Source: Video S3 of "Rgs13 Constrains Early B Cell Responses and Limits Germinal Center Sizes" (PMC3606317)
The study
The authors replaced the Rgs13 coding region with GFP in mice, so that GFP reports Rgs13 gene activity and RGS13 protein is lost. RGS13 is a regulator of G-protein signalling found in germinal centre B cells. They study B cell responses after immunization.

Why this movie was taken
It is the day 8 recording in a set of intravital two-photon movies of the inguinal lymph node of living, anaesthetised knock-in mice at different days after sheep red blood cell (sRBC) injection into the abdomen. Green: GFP-positive knock-in cells. Blue: wild-type B cells transferred one day before imaging (CMF2HC dye), and also collagen of the capsule (second harmonic signal). Red: follicular dendritic cell network (injected anti-CD21/35-PE). White lines: edge of the B cell follicle, drawn by the authors. Eight panels show the same field at depths 10 µm apart, labelled shallow (top left) to deep (bottom right). Clock h:min:sec, 0:00:00 to 0:29:20, 56 frames, about 32 s apart. Scale bar 200 µm.

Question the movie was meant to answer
Where are the GFP-positive cells in the lymph node at this stage, and how do they behave?

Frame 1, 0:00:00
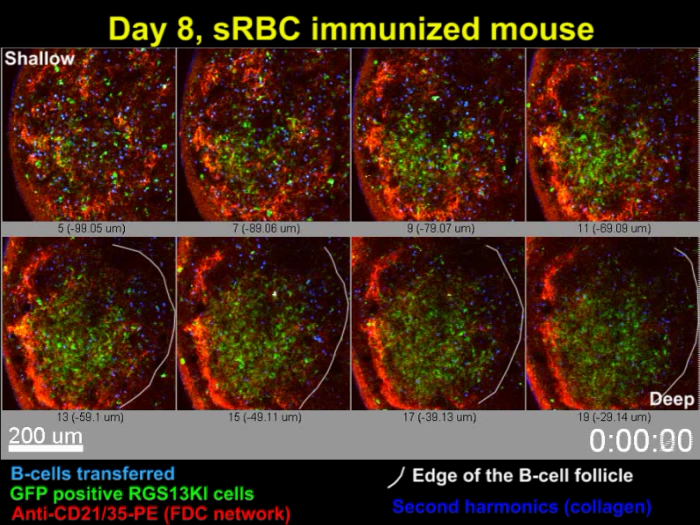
This B cell follicle in a lymph node appears to contain a well-formed germinal centre eight days after immunization. In other work, antigen-activated B cells gather inside the follicle, proliferate and mutate their antibody genes in a dark zone. They then test their receptors on antigen displayed by follicular dendritic cells (FDCs) in a light zone. Chemokines acting through CXCR4 and CXCR5 guide this traffic, and RGS13 dampens the G-protein signals from such receptors. GFP here reports Rgs13 gene activity, not RGS13 protein.

GFP-positive cells already form a dense cluster, roughly 240 by 300 µm in the deeper planes, inside the authors' follicle edge. The strongest CD21/35 labelling borders the cluster on its capsule side and is sparser within it, so that border is probably the light-zone side. A thinner, diffuse layer of label directly beneath the capsule lies apart from it and is probably antibody in the subcapsular sinus, not FDC. Wild-type B cells, transferred only a day earlier and probably mostly naive, are scarce in the cluster but common around it and in the shallow planes, as expected for a surrounding follicular mantle. Scattered, often brighter GFP-positive cells lie outside the cluster; their identity and direction of travel are unknown. Dimmer GFP in deep planes may partly reflect light scattering.

The movie can now test whether GFP-positive cells move within the cluster, stay confined there, or exchange with the surrounding follicle.

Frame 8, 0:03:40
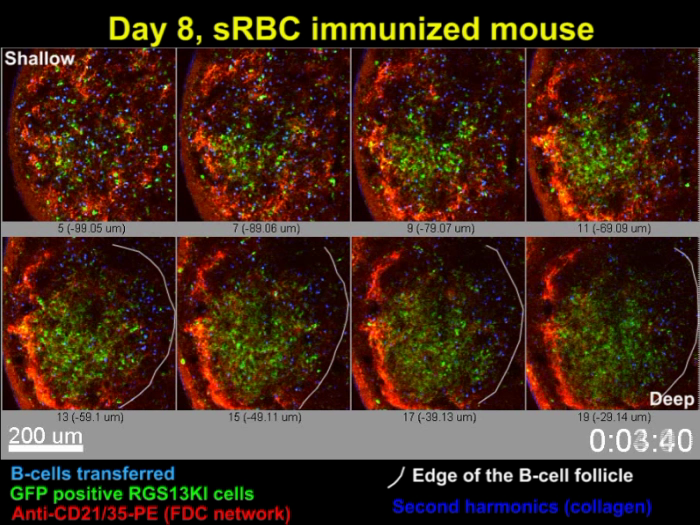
The germinal centre holds its shape while the cells within it change places. Over nearly four minutes the fine pattern of GFP-positive cells inside the cluster rearranges, yet its outline and its border with the dense FDC network on the capsule side stay put. This fits cells crawling locally over a fixed stromal scaffold. Elsewhere, germinal centre B cells crawl at several micrometres per minute, enough to move a few cell lengths here, but packing prevents me from following individual tracks or seeing any net flow between zones.

The transferred B cells also shift position around the cluster and remain sparse in its deep core, so short-term mixing has not blurred the boundary. Not every GFP-positive cell is equally motile: one large, bright cell outside the cluster stays almost in place, possibly a different cell type or a B cell in a prolonged contact. The slightly denser cluster in shallow planes probably reflects small depth drift rather than recruitment.

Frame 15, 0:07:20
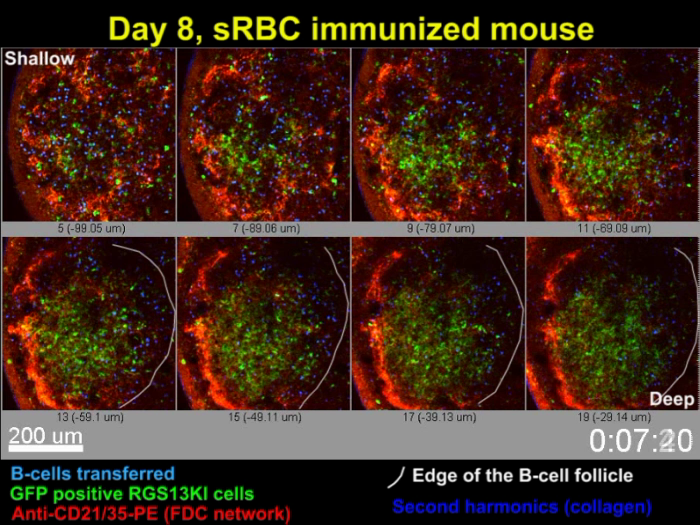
The germinal centre keeps its boundary through a second interval of cell movement, so local motility and confinement of the population coexist for at least seven minutes. GFP-positive cells change their fine arrangement within the cluster, and transferred B cells rearrange around it, but neither visibly blurs the deep border. Probably the cells turn often and respond to local chemokine and adhesion cues, so movement need not carry them out; brief crossings by single cells could still escape me.

In the shallow planes, the FDC network opens into an arc resembling the next deeper plane. Stromal cells would not remodel together this fast, so this supports tissue rising through the imaging planes, and the apparent cluster growth there is not evidence of recruitment or division.

The large bright GFP-positive cell outside the cluster remains anchored. A small spot with mixed signals at one flank of the cluster also keeps its lateral place while its neighbours change, though it has faded from the deepest plane that first showed it, in line with the rising tissue. It could be a macrophage holding labelled or autofluorescent debris, but its identity is untested.

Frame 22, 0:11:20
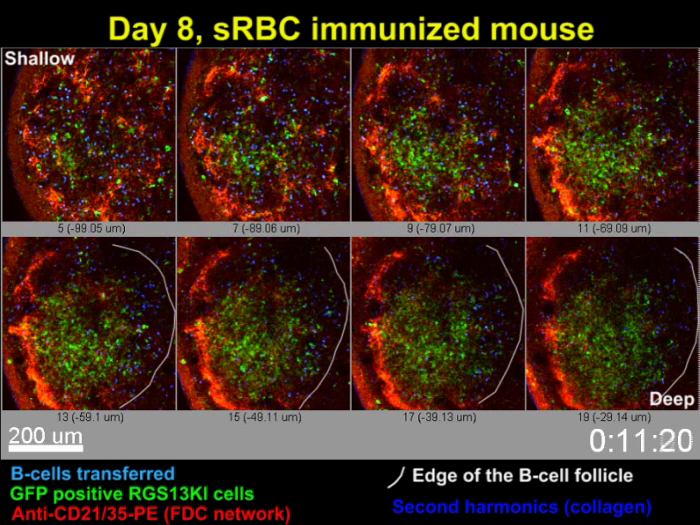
The germinal centre remains a stable compartment with mobile occupants: after eleven minutes, GFP-positive cells still rearrange inside it, yet the population has neither spread toward the follicle edge nor retreated from the dense FDC border. Transferred B cells again change places around it and remain sparse in its deep core. That persistence favours continuing confinement, probably through local chemokine and adhesion cues, although I cannot exclude exchange of individual cells or a slow net flow between zones.

The mixed-signal spot at the cluster's flank fades from its former plane while a similar spot appears in the next shallower plane at about the same lateral position, a rise of about 10 µm since the start. The candidate macrophage therefore need not have crawled or lost its contents; tissue moving up through the imaging planes explains this better, and also the more cluster-like GFP pattern in the shallowest plane. The capsule's outer edge shifts by only about 2 µm, so the follicle moves relative to its capsule rather than the whole node drifting as one. A large bright GFP-positive cell far from the capsule moves no more than the tissue around it, so the contrast between motile and anchored cells persists.

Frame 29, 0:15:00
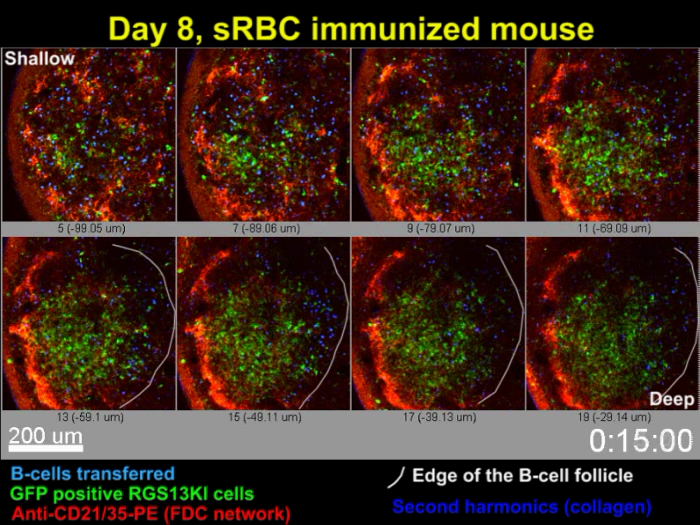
The follicle keeps its naive-type B cells circulating around a confined germinal centre. On the side away from the capsule, midway down the stack, the transferred B cells become more conspicuous between the GFP-positive cluster and the follicle edge, and they stay there for the last few minutes, so this is more than flicker. Over the same minutes they thin out one plane deeper, and the two planes together hold about the same number. The mantle has therefore redistributed cells in depth rather than gained them, either by crawling or because the rising tissue carries a populated layer up.

The separation is looser at the cluster's shallow face, where several transferred B cells lie among or directly against GFP-positive cells. In other work, follicular B cells can enter germinal centres, especially the light zone, so the border is probably permeable to single cells. Overlap within the optical section could also mimic entry. Deeper, the GFP-positive population holds its outline against the dense FDC network; the fainter deepest GFP is no evidence of Rgs13 being switched off.

Beneath the capsule, the diffuse band has broadened since the start, and the FDC network beside it sits about 6 µm further inward in the shallowest plane. The subcapsular sinus is probably beginning to distend.

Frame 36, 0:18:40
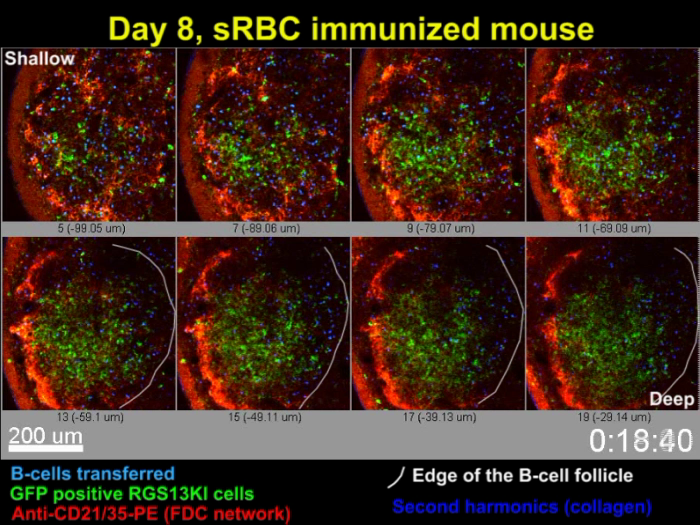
The mantle around the germinal centre keeps exchanging its B cells. On the side away from the capsule, the tight group of transferred B cells that stood out midway down the stack loosens and spreads along the crescent, which still holds about as many cells, while a few more appear one plane deeper. The mixed-signal spot continues to rise slightly, so drift would have emptied the deeper plane further. That makes crawling the more likely cause of this rearrangement, though local tissue tilt remains possible.

Transferred B cells persist among GFP-positive cells at the cluster's shallow face and lie against its far flank, and a few now appear among GFP-positive cells further inside, midway down the stack, without filling the deep core. The GFP-positive cells again rearrange inside a stable outline. Probably both populations explore the same chemokine-rich follicle by random-like crawling, while GFP-positive cells respond to additional cues that retain them. The movie shows the confinement, but not which cues cause it or whether losing RGS13 alters it.

The band beneath the capsule grows brighter while diffuse CD21/35 label elsewhere weakens, so this is a local change. Probably lymph carrying free antibody is collecting in the subcapsular sinus; in other work, large molecules are mostly held there instead of passing into follicular conduits (PMC6922347).

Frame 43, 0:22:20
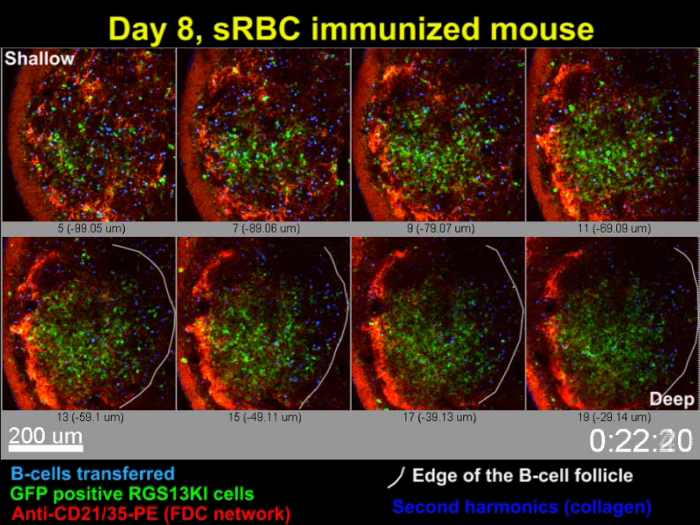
The germinal centre is in a dynamic steady state: after 22 minutes its GFP-positive cells still rearrange locally, yet the population keeps its outline and its border with the dense FDC network. Transferred B cells redistribute along the far flank of the cluster without further build-up, and midway down the stack a few lie among GFP-positive cells, some of them well inside the edge. This looks more like repeated, undirected probing of the mantle and cluster than a sustained inflow. The few cells inside could be visiting or merely overlapping in depth, and I cannot follow one far enough to show entry and exit.

The main change lies outside the germinal centre. The band beneath the capsule is now clearly wider and brighter, and in the shallowest plane the FDC network on that side has moved about 11 µm inward since the start, while the capsule's outer edge has not moved. The subcapsular sinus is probably filling and pressing the follicle inward as a whole, without disturbing the cluster's organization.

The GFP-positive cluster again looks fuller in the second-shallowest plane, in the same direction as the earlier drift, so I would not read it as recruitment. Bright GFP-positive cells outside the cluster, including a pair beside the FDC network far from the capsule, move only with the tissue around them, so the difference in motility persists even though their identity remains unknown.

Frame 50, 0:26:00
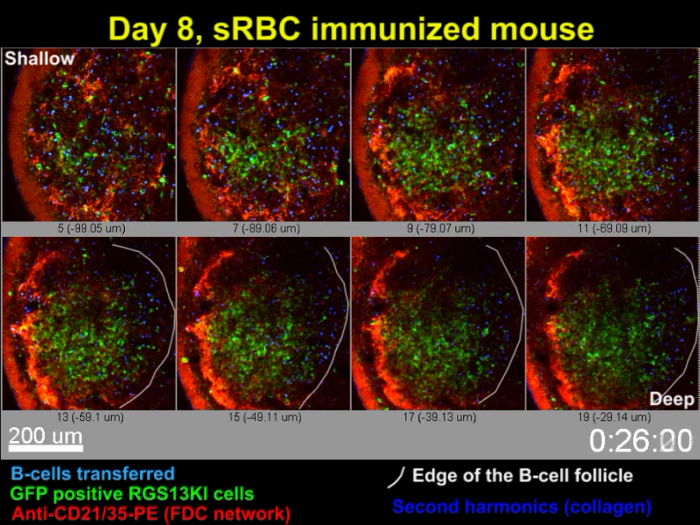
The germinal centre continues in its steady state, with GFP-positive cells reshuffling inside an outline that still abuts the dense FDC network after 26 minutes. The GFP pattern turns over without a visible advance toward the capsule or the far follicle edge, so local crawling still accounts for it better than migration of the population as a whole.

Transferred B cells keep changing places in the crescent between the cluster and the far follicle edge. Midway down the stack, a short row of them now lies among GFP-positive cells in the half of the cluster away from the capsule and lasts for several frames, so some have probably entered, although the core stays about five times sparser than the crescent. A few also stand beside a gap in the FDC network on the capsule side. They are probably exploring the mantle there, where follicular B cells elsewhere can sample antigen on stromal or macrophage surfaces, but no such contact is resolved here.

The probable subcapsular sinus goes on widening and brightening, and the neighbouring FDC network keeps shifting inward with it. The bright GFP-positive pair beside the FDC network far from the capsule still moves only with its surroundings.

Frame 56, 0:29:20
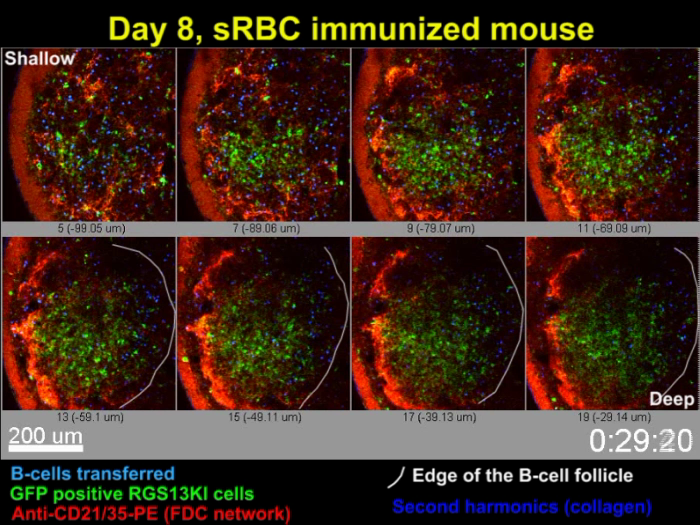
The germinal centre ends the recording as it began, a confined population of moving cells. Over these last three minutes, GFP-positive cells again change their fine arrangement without carrying the cluster past the dense FDC border or toward the far follicle edge. Transferred B cells still shift through the crescent beyond it, and some remain beside the FDC gap on the capsule side, so this is not a clear case of brief visits. Some still lie among GFP-positive cells in the shallower planes and, midway down, inside the cluster, so its margin is probably permeable, or overlapped in depth.

The band beneath the capsule is now roughly twice as wide as at the start, from about 25 to 50 µm, with the FDC network beside it displaced about 16 µm inward in the shallowest plane and less in deeper ones. Sinus swelling probably explains this, although tilting of the node could contribute. The bright GFP-positive pair far from the capsule has been carried a similar distance with its surroundings, but it has not crawled away from them.

So at day 8 most GFP-positive cells occupy the germinal centre and crawl locally within it. Half an hour is short beside the hours that movement between zones takes in other studies, so slow exchange remains possible. Without RGS13-sufficient germinal centre cells for comparison, the movie cannot show what RGS13 loss changes.

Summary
The follicle contains a germinal centre in steady state, with moving cells in a stable compartment. At 0:00:00, GFP-positive cells, in which Rgs13 is active, form a dense cluster roughly 240 by 300 µm in the deeper planes. The dense FDC network lies against its capsule side, and transferred wild-type B cells mainly surround it. The fine GFP pattern is largely replaced within about four minutes while the FDC pattern persists, and the deep outline does not spread. The transferred cells crawl at roughly 4 µm/min in projection. They become denser beside the far follicle edge midway down the stack by 0:15:00 as the next deeper plane thins, then spread along that crescent without leaving it. Several lie among GFP-positive cells at the shallow face, and from about 0:18:40 a few appear inside the cluster midway down. Apparent filling of the cluster in shallow planes is better explained by tissue rising through the planes than by recruitment. Meanwhile the band beneath the capsule, probably the subcapsular sinus, brightens and roughly doubles in width by 0:29:20, and the follicle beside it shifts inward. FDCs and other stroma probably supply the scaffold, while chemokine and adhesion cues retain crawling GFP-positive cells; the movie shows confinement but not those cues.

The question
Most GFP-positive cells occupy a germinal centre-like cluster inside the follicle, beside the dense FDC network; a minority lie outside it. The deeper planes at 0:00:00, 0:15:00 and 0:29:20 show this location clearly. The companion recordings from days 1 and 2 show only scattered cells and small aggregates, mostly near the follicle edge, in other animals. The cells appear to crawl locally while the population stays confined, as the changing pattern within a stable outline shows from 0:00:00 through 0:07:20 to 0:29:20. A few bright cells outside move only with the tissue. The movie therefore answers the location clearly but the behaviour only partly: crowding and tissue movement prevent reliable tracking in the cluster, so speeds of its cells, zone-to-zone migration and exchange with the follicle remain unresolved. It cannot show how losing RGS13 affects movement.

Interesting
1. Some large, bright GFP-positive cells outside the cluster do not crawl; they are only carried with the tissue. They could be plasmablasts, B cells in long contacts, or another cell type that expresses Rgs13 or is autofluorescent. I am fairly sure they are anchored, but unsure what they are. Spectral imaging, then CD138, B220 and myeloid staining, would help.

2. Transferred B cells lie among GFP-positive cells at the cluster's shallow face and later, in small numbers, inside it midway down, though the core stays several times sparser than the mantle. The germinal centre may admit visiting naive B cells. Their presence is clear, but entry is uncertain because cells can overlap in depth. Finer optical sections and tracking, with and without CXCR5 blockade, could test this.

3. GFP-positive cells extend from the dense FDC border well into FDC-poor tissue. Rgs13 may be active in both light and dark zones, though lasting GFP could outlive promoter activity. I am moderately sure of the distribution, less of the zones. CXCR4, CD86 and Rgs13 mRNA staining could distinguish these.

4. The band beneath the capsule widens from about 25 to 50 µm and brightens while diffuse label elsewhere fades. Lymph carrying free antibody may be collecting in the subcapsular sinus, perhaps because drainage is slowed in the exposed node. I am fairly sure of the widening, less of the cause. LYVE-1 staining and a lymph-borne tracer would test it.

